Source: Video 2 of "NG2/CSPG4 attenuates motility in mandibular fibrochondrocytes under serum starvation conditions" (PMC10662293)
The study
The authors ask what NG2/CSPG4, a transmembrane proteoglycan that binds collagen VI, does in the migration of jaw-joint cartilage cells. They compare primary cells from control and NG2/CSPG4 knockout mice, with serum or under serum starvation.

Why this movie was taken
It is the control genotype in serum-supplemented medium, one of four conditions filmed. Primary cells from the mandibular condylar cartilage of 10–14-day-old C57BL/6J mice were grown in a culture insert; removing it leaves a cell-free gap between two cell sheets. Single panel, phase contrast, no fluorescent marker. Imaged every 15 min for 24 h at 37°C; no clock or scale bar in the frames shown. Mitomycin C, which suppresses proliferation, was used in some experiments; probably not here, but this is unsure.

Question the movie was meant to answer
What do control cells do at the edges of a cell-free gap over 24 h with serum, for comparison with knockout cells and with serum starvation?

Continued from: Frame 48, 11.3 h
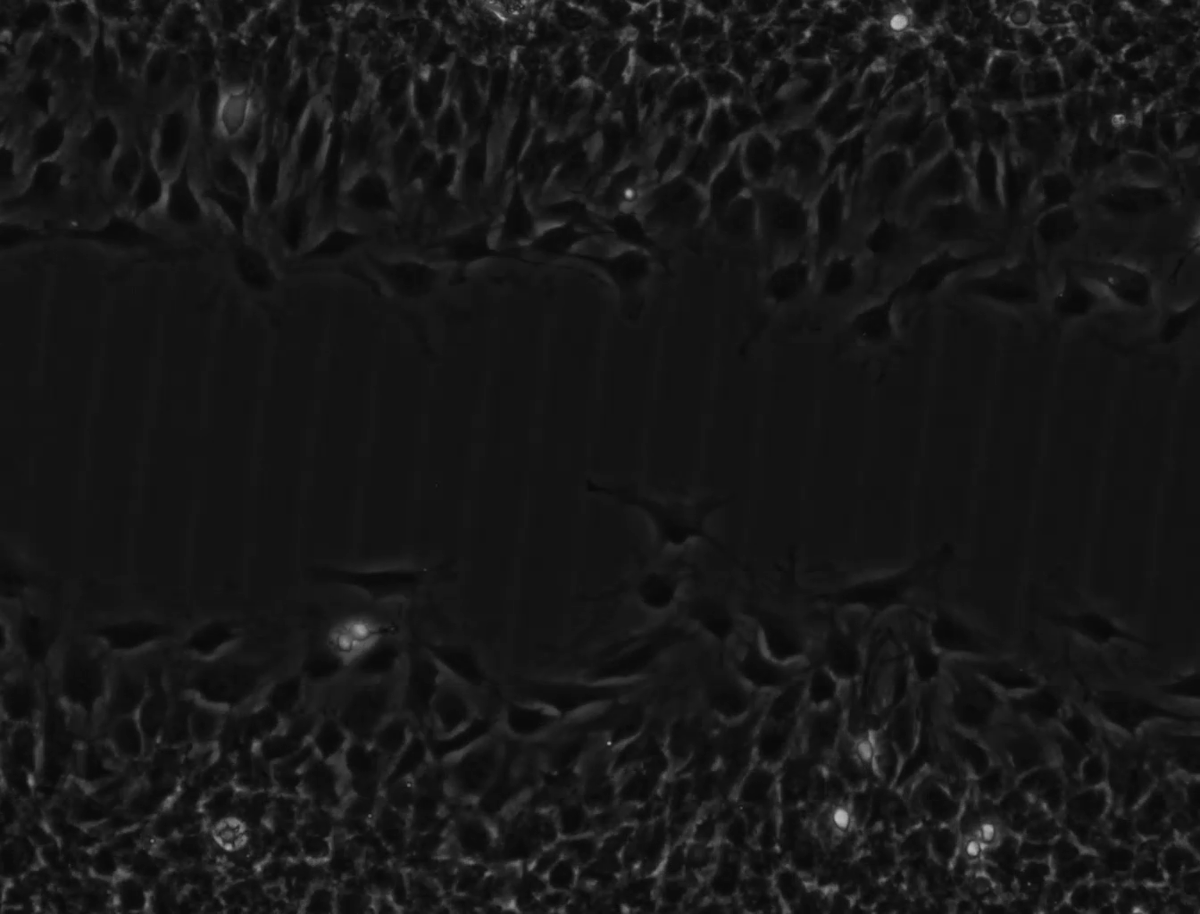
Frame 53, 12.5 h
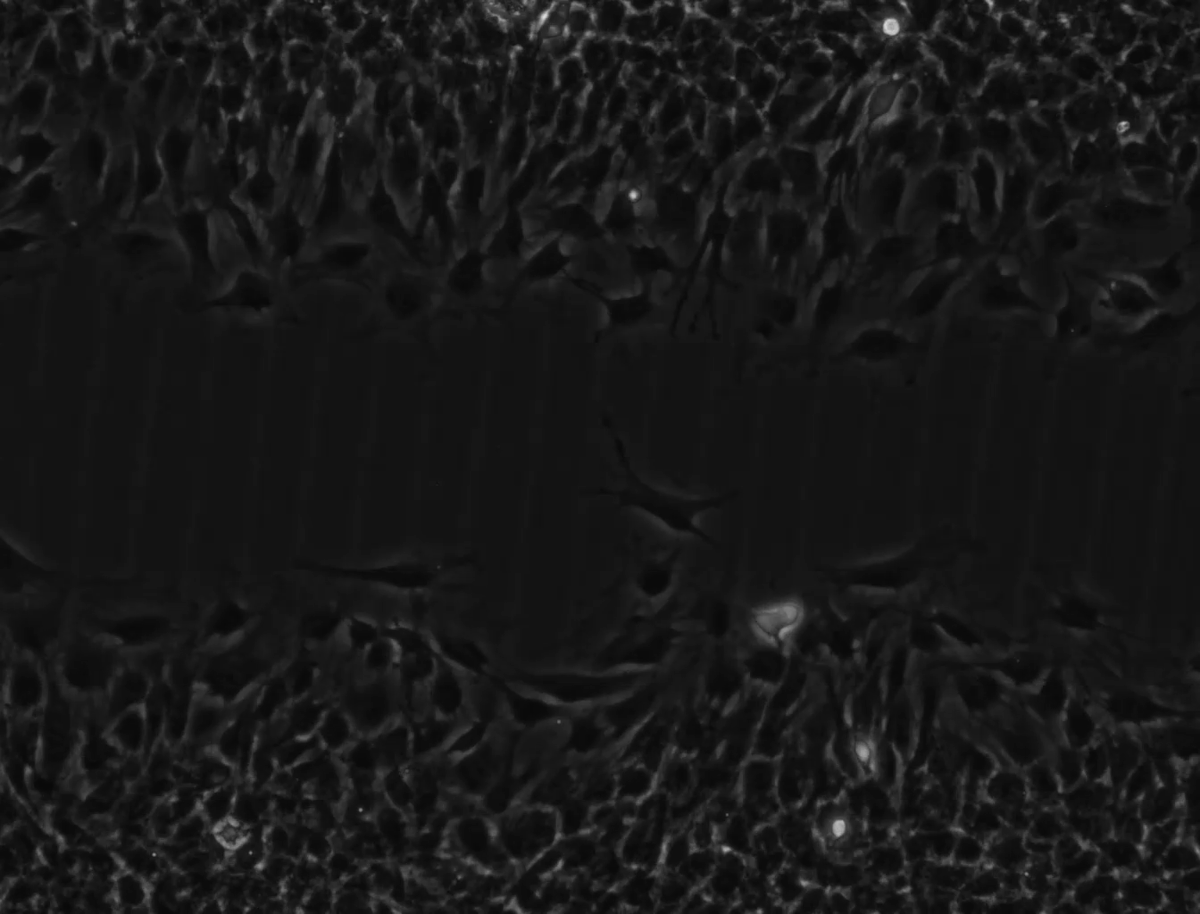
The forked leader in the lower sheet redirects its effort. From about 12.0 h it grows a new process toward the opposing sheet, while its earlier long arm stops gaining ground. Its body turns crosswise and its tail shortens, yet it barely advances, so actin-driven extension again outruns movement of the cell body.

To one side of this leader, another fibrochondrocyte pushes up to the margin and is spread and star-shaped at 12.0 h. Fifteen minutes later it has drawn in and turned bright, and it is still contracted at 12.5 h. This is probably mitotic entry at the front, though no cleavage shows and simple retraction remains possible.

The lobed cell behind the other leader respreads by about 12.2 h, supporting late mitosis, and the rounded upper-sheet cell becomes lobed and flattens.

Several upper-sheet leaders now advance more than the lower ones while substrate specks stay put. In a lagging stretch there, a slender cell extends long, thin processes toward the gap, perhaps exploring before its body follows.

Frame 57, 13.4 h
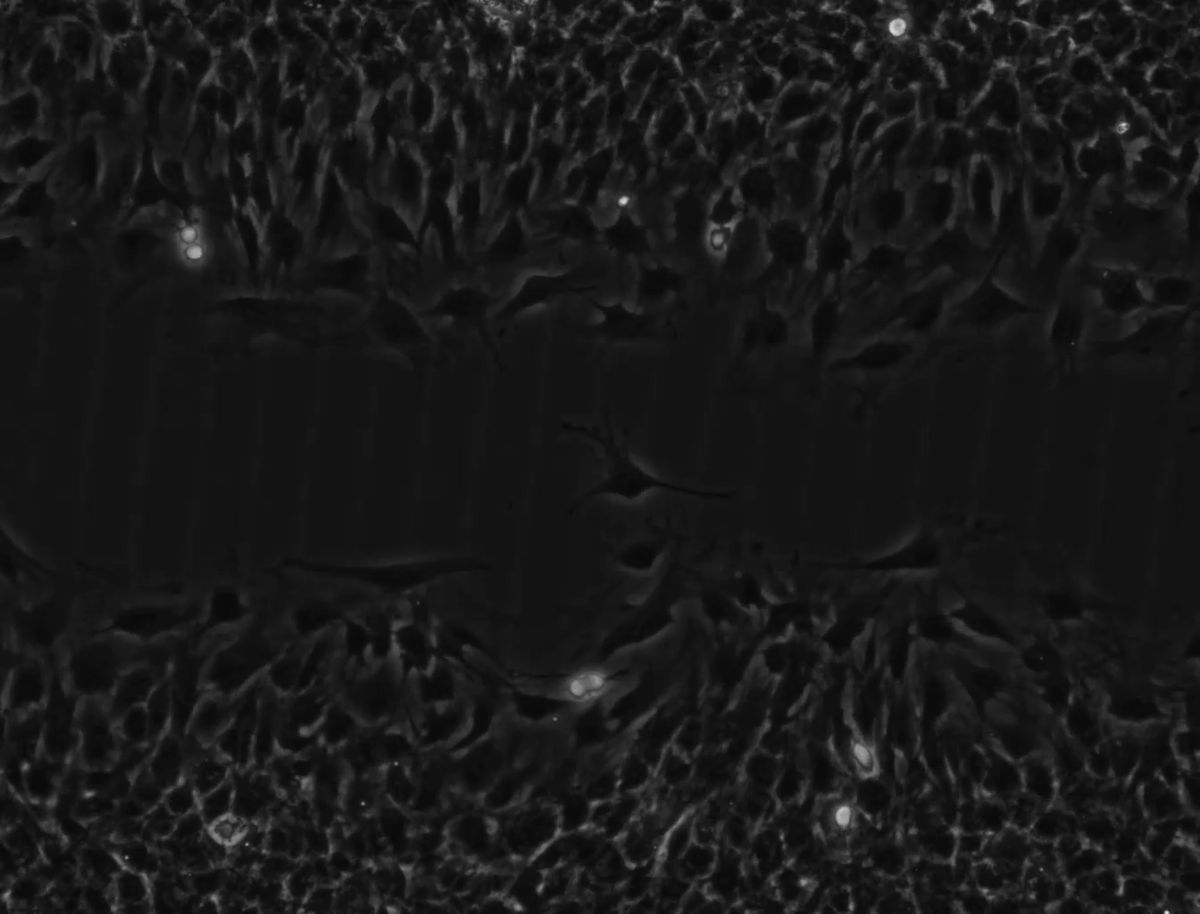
Division is now common at and just behind both edges. The contracted front cell in the lower sheet is splitting apart by 12.7 h and has flattened into dark, adjoining cells by 13.0 h, so it was late in mitosis rather than simply retracting. Nearby, a long margin-aligned cell rounds by 13.2 h and is lobed by 13.4 h, still joined to thin processes, probably retraction fibres that keep it anchored. An upper-sheet edge cell follows the same course, while a deeper one cleaves and flattens by 13.0 h.

The slender upper-sheet cell loses its long processes by 13.0 h, and a small, bright, lobed cell later sits where its body was. If they are the same cell, my exploration reading was probably wrong, and those processes marked withdrawal before mitosis.

The forked leader's body now follows its gap-facing process as the old tail shortens, but it also extends a long side arm, so traction probably remains divided. Its follower keeps pace, whereas another lower leader stays stretched along the margin with little net gain.

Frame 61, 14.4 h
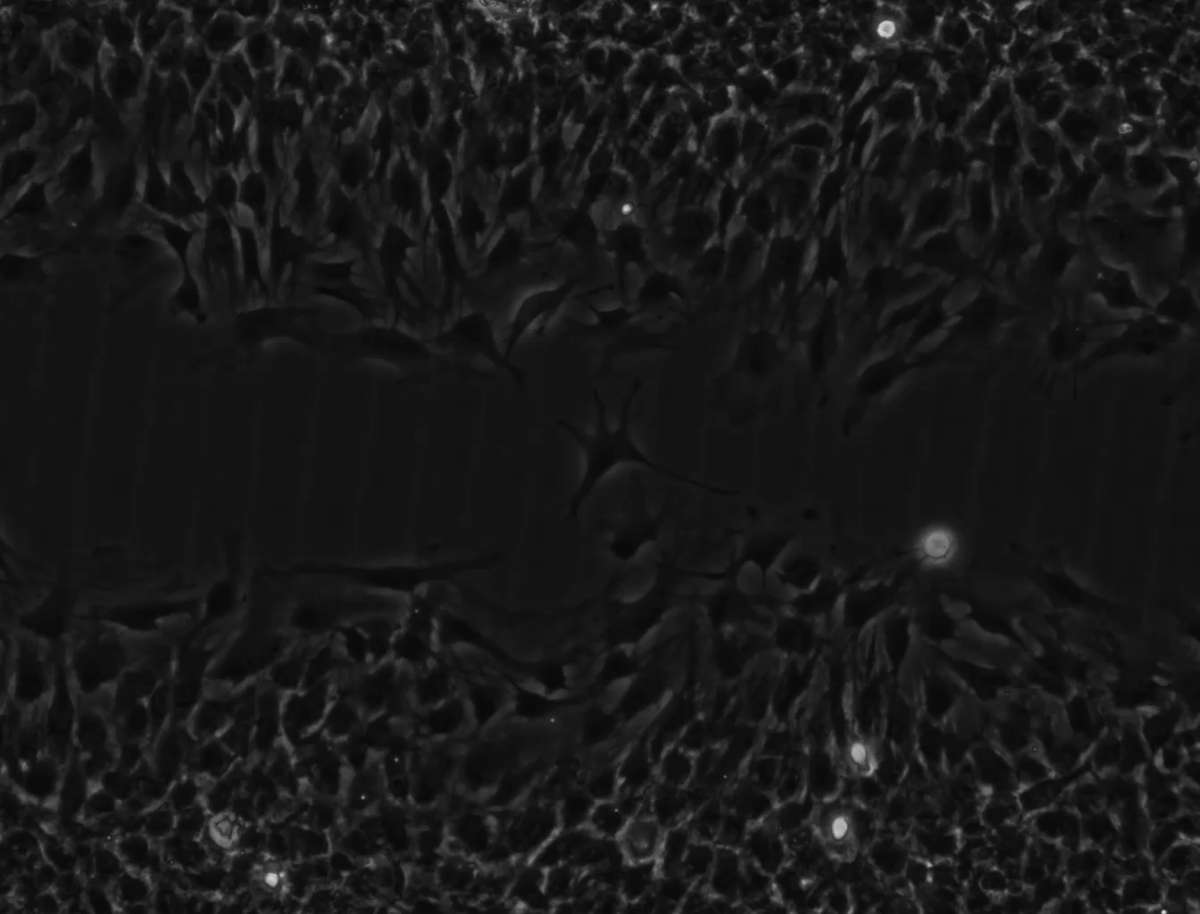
The fibrochondrocytes keep mitosis and invasion going together, now even in an exposed leader. In the lower sheet, an edge cell swaps a one-sided shape for processes at both ends by 13.9 h, contracts by 14.2 h and is round by 14.4 h, still tied to its surroundings by thin strands. This is probably mitotic entry, with retraction fibres marking old adhesions, though no cleavage shows yet. Its advance pauses, while neighbours beside it move up to the margin behind curved lamellae.

The lobed pairs at both edges flatten within about 15 min. A slender cell later reaches into the gap near the upper pair's site and may be a daughter, so division need not cost an edge position for long.

The forked leader's body moves toward the opposing sheet as gap-facing processes lengthen. Its side arm's tip stays put while the arm thins, suggesting it has become a trailing anchor. Its follower advances less. An upper-sheet leader also turns from lying along the margin to pointing into the gap as it advances.

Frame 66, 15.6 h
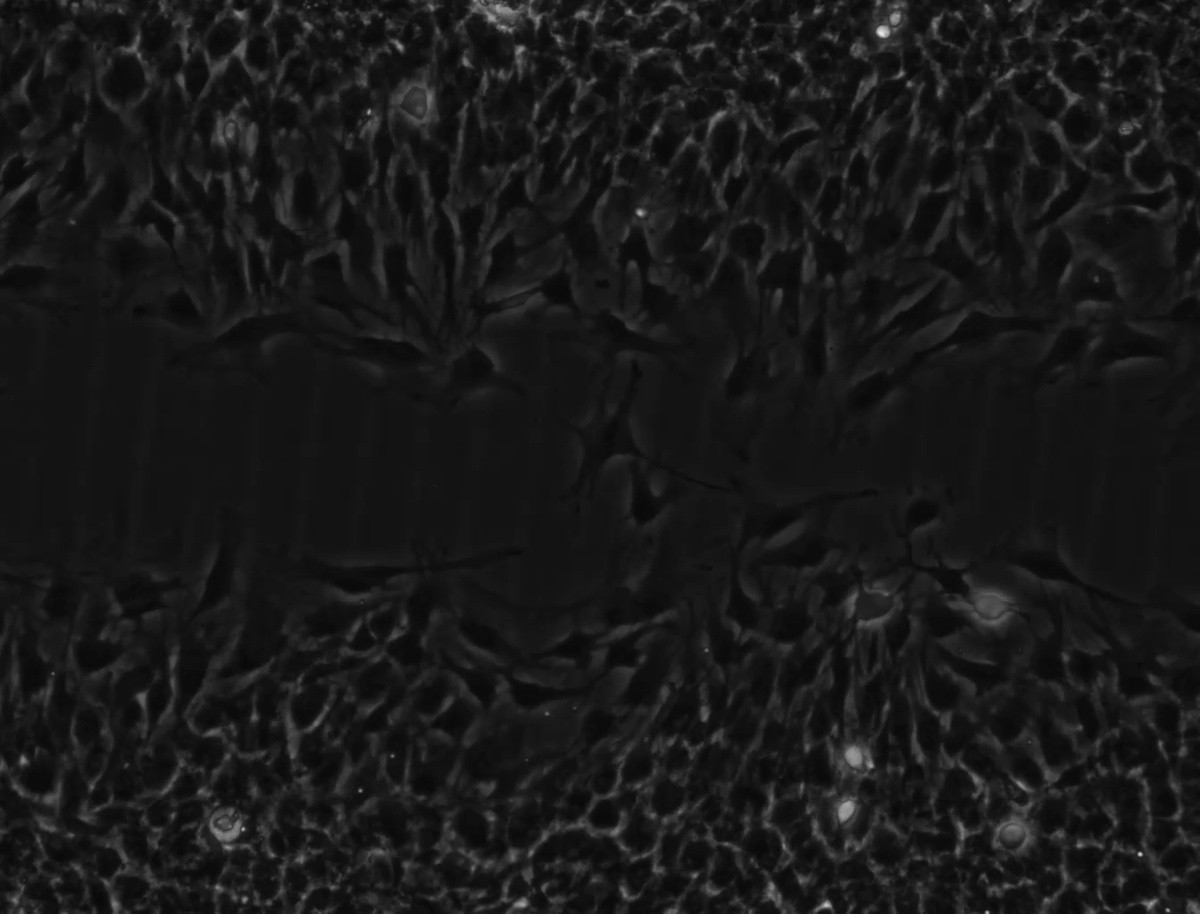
The exposed lower-sheet fibrochondrocyte completes mitosis, and its division adds to the front instead of setting it back. It has cleaved by 14.6 h; at 14.9 h the gap-side daughter is already spreading while its sister remains bright. The first crawls out ahead by 15.4 h, while the sister flattens among the margin cells. Retraction fibres often guide division and respreading in other cells (PMC7614879), but the open side may also favour the outer daughter.

A spindle-shaped upper-edge cell becomes lobed by 14.9 h and flattens by 15.4 h. It lies well away from the slender cell I suggested was a fresh daughter, which stays spread, so that reading is untouched. Two lower-sheet cells near the division site are contracting by 15.6 h, perhaps for mitosis.

The forked leader now commits mainly to one gap-facing process, which nearly reaches the upper sheet. Its side arm's tip stays fixed, supporting an anchor, and its follower closes in. In the upper sheet, elongated followers converge behind an advancing leader, suggesting pull through contacts or shared guidance.

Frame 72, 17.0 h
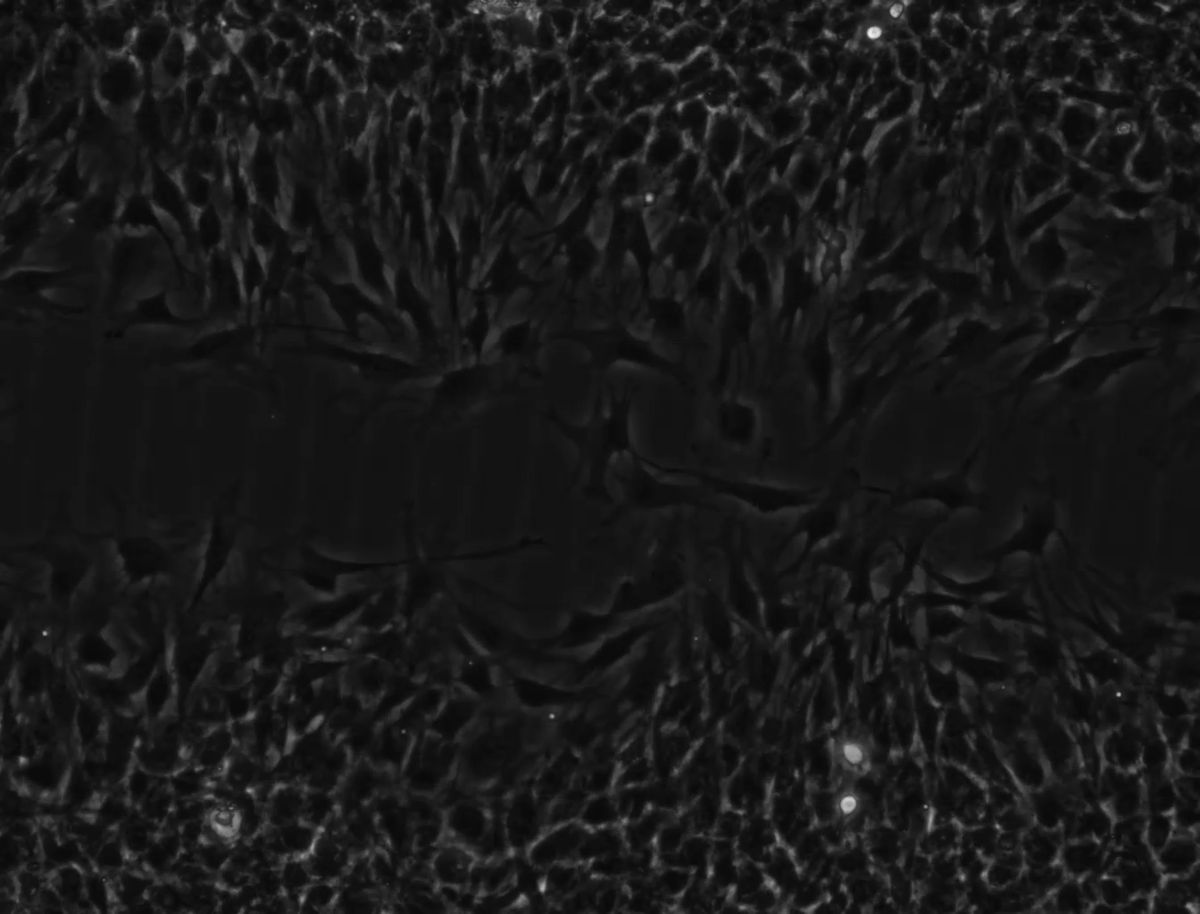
The fibrochondrocytes are closing the gap unevenly: its middle is now nearly bridged, while one side stays open behind margin-aligned cells that gain little. The forked leader's tip is at or very near an upper-sheet cell, and its body has almost stopped. Contact inhibition of locomotion could explain this, but so could its fixed side arm, and phase contrast cannot prove contact. Its follower and a neighbouring lower-sheet cell lengthen sideways beside that arm, perhaps using it as a guide. From the opposite side, an upper-sheet cell moves well out ahead from about 16.1 h.

The two contracting lower-edge cells were mitotic: they look cleaved or respreading at 15.8 h and are flat by 16.1 h. Deeper cells in both sheets round, become lobed and flatten, so proliferation continues alongside invasion. The gap-side daughter becomes star-shaped and turns partly along the margin while staying in front, and slender followers fan out behind the lower edge, consistent with pull or shared guidance.

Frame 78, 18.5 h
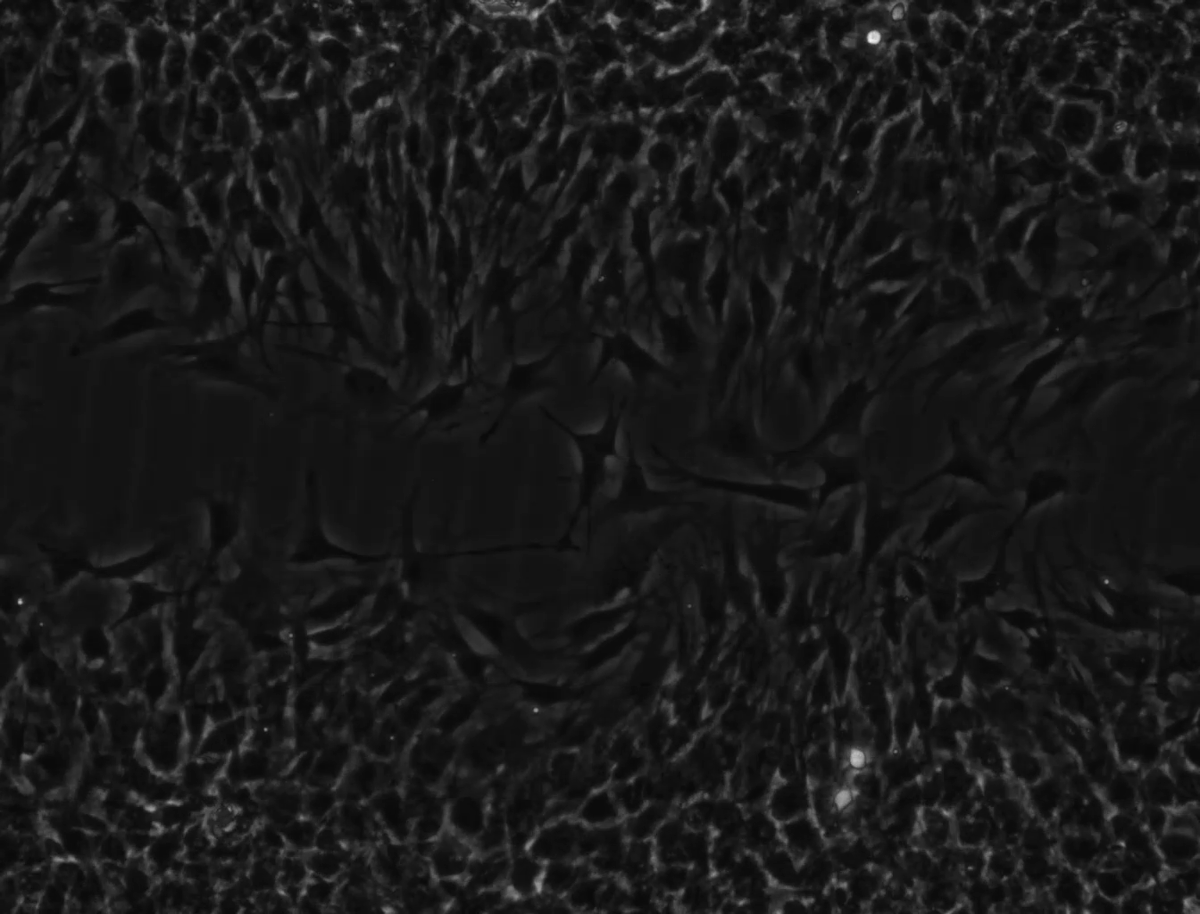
The fibrochondrocytes are consolidating the bridge in the middle of the gap, while the wider open stretch beside it closes slowly. The forked leader, now at the bridge, sends a thin process back toward the lower sheet. By about 17.8 h it appears to meet the long arm of a margin-aligned lower cell. That lower cell also grows a gap-facing process, and smooth concave edges span these extensions, suggesting contractile actin arcs pulled between adhesions. Such cells can frame open space without filling it. On the other side of the bridge, a star-shaped lower leader moves clearly inward and curved upper-sheet lamellae narrow the gap.

Division continues at the front: a lower-edge cell rounds by 17.3 h, is separating by 17.8 h and is flattened by 18.0 h. One daughter lies along the margin behind a broad lamella, the other just behind it, so this division keeps the edge occupied but, unlike the earlier one, launches no leader. An upper-sheet cell and deep lower-sheet cells follow similar mitotic courses.

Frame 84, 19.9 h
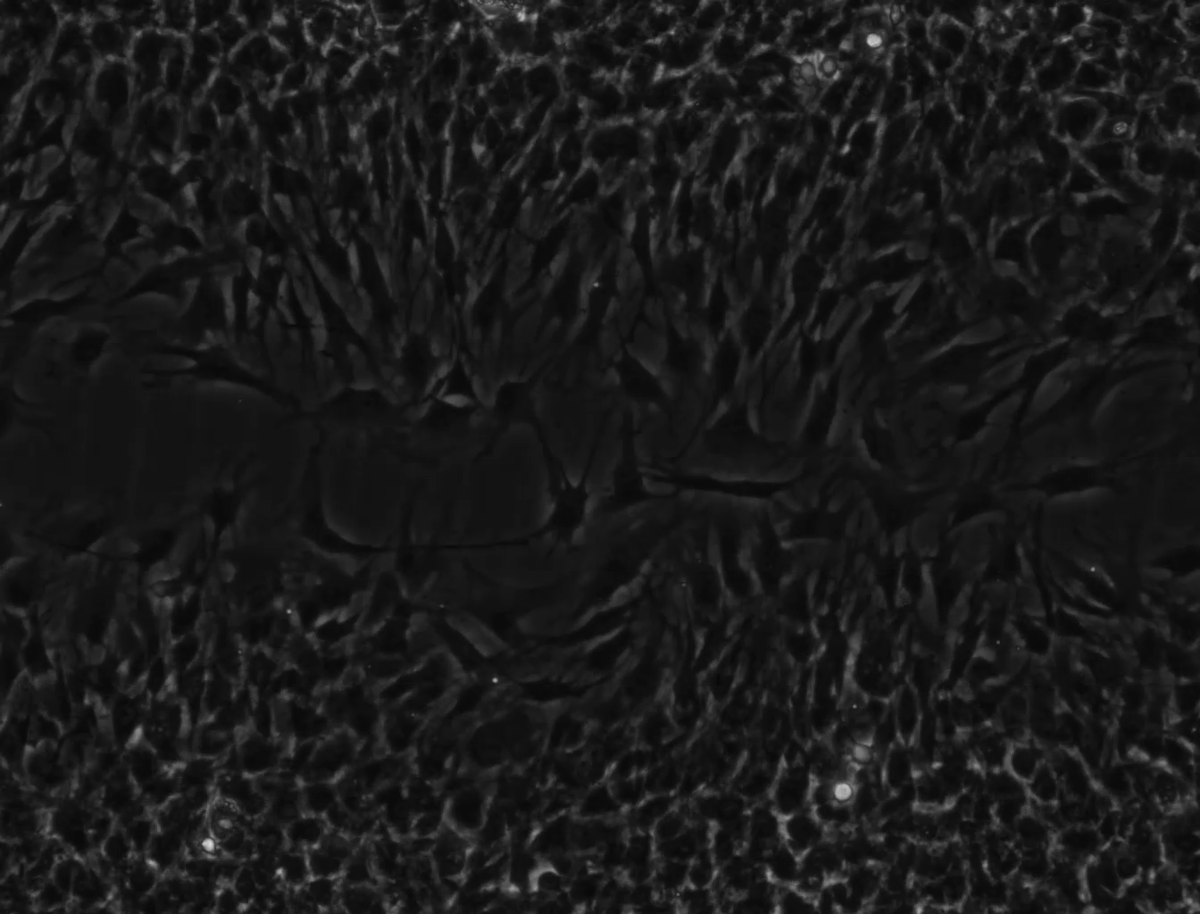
The fibrochondrocytes are now dividing the remaining space into smaller pockets. The forked leader reverses: its body moves about one cell length back toward the lower sheet along the process it had sent there, while thin strands still reach the upper cells. Contact with those cells may have suppressed protrusion on that side, letting contraction draw the body toward its other adhesions; the bridge is therefore less settled than I suggested. The margin-aligned lower cell extends its gap-facing process until it appears to meet the upper sheet, enclosing a pocket with a smooth, concave lower edge, consistent with contractile tension. Upper-sheet leaders enter this pocket side by side behind broad lamellae.

On the other side of the bridge, the star-shaped leader pushes up among upper cells and its neighbour stretches along the narrowing space, so the sheets there are nearly joined.

One compact bright cell in the lower sheet fades into blister-like remnants while its partner stays rounded. With no division over many hours, death is likelier, although detachment remains possible.

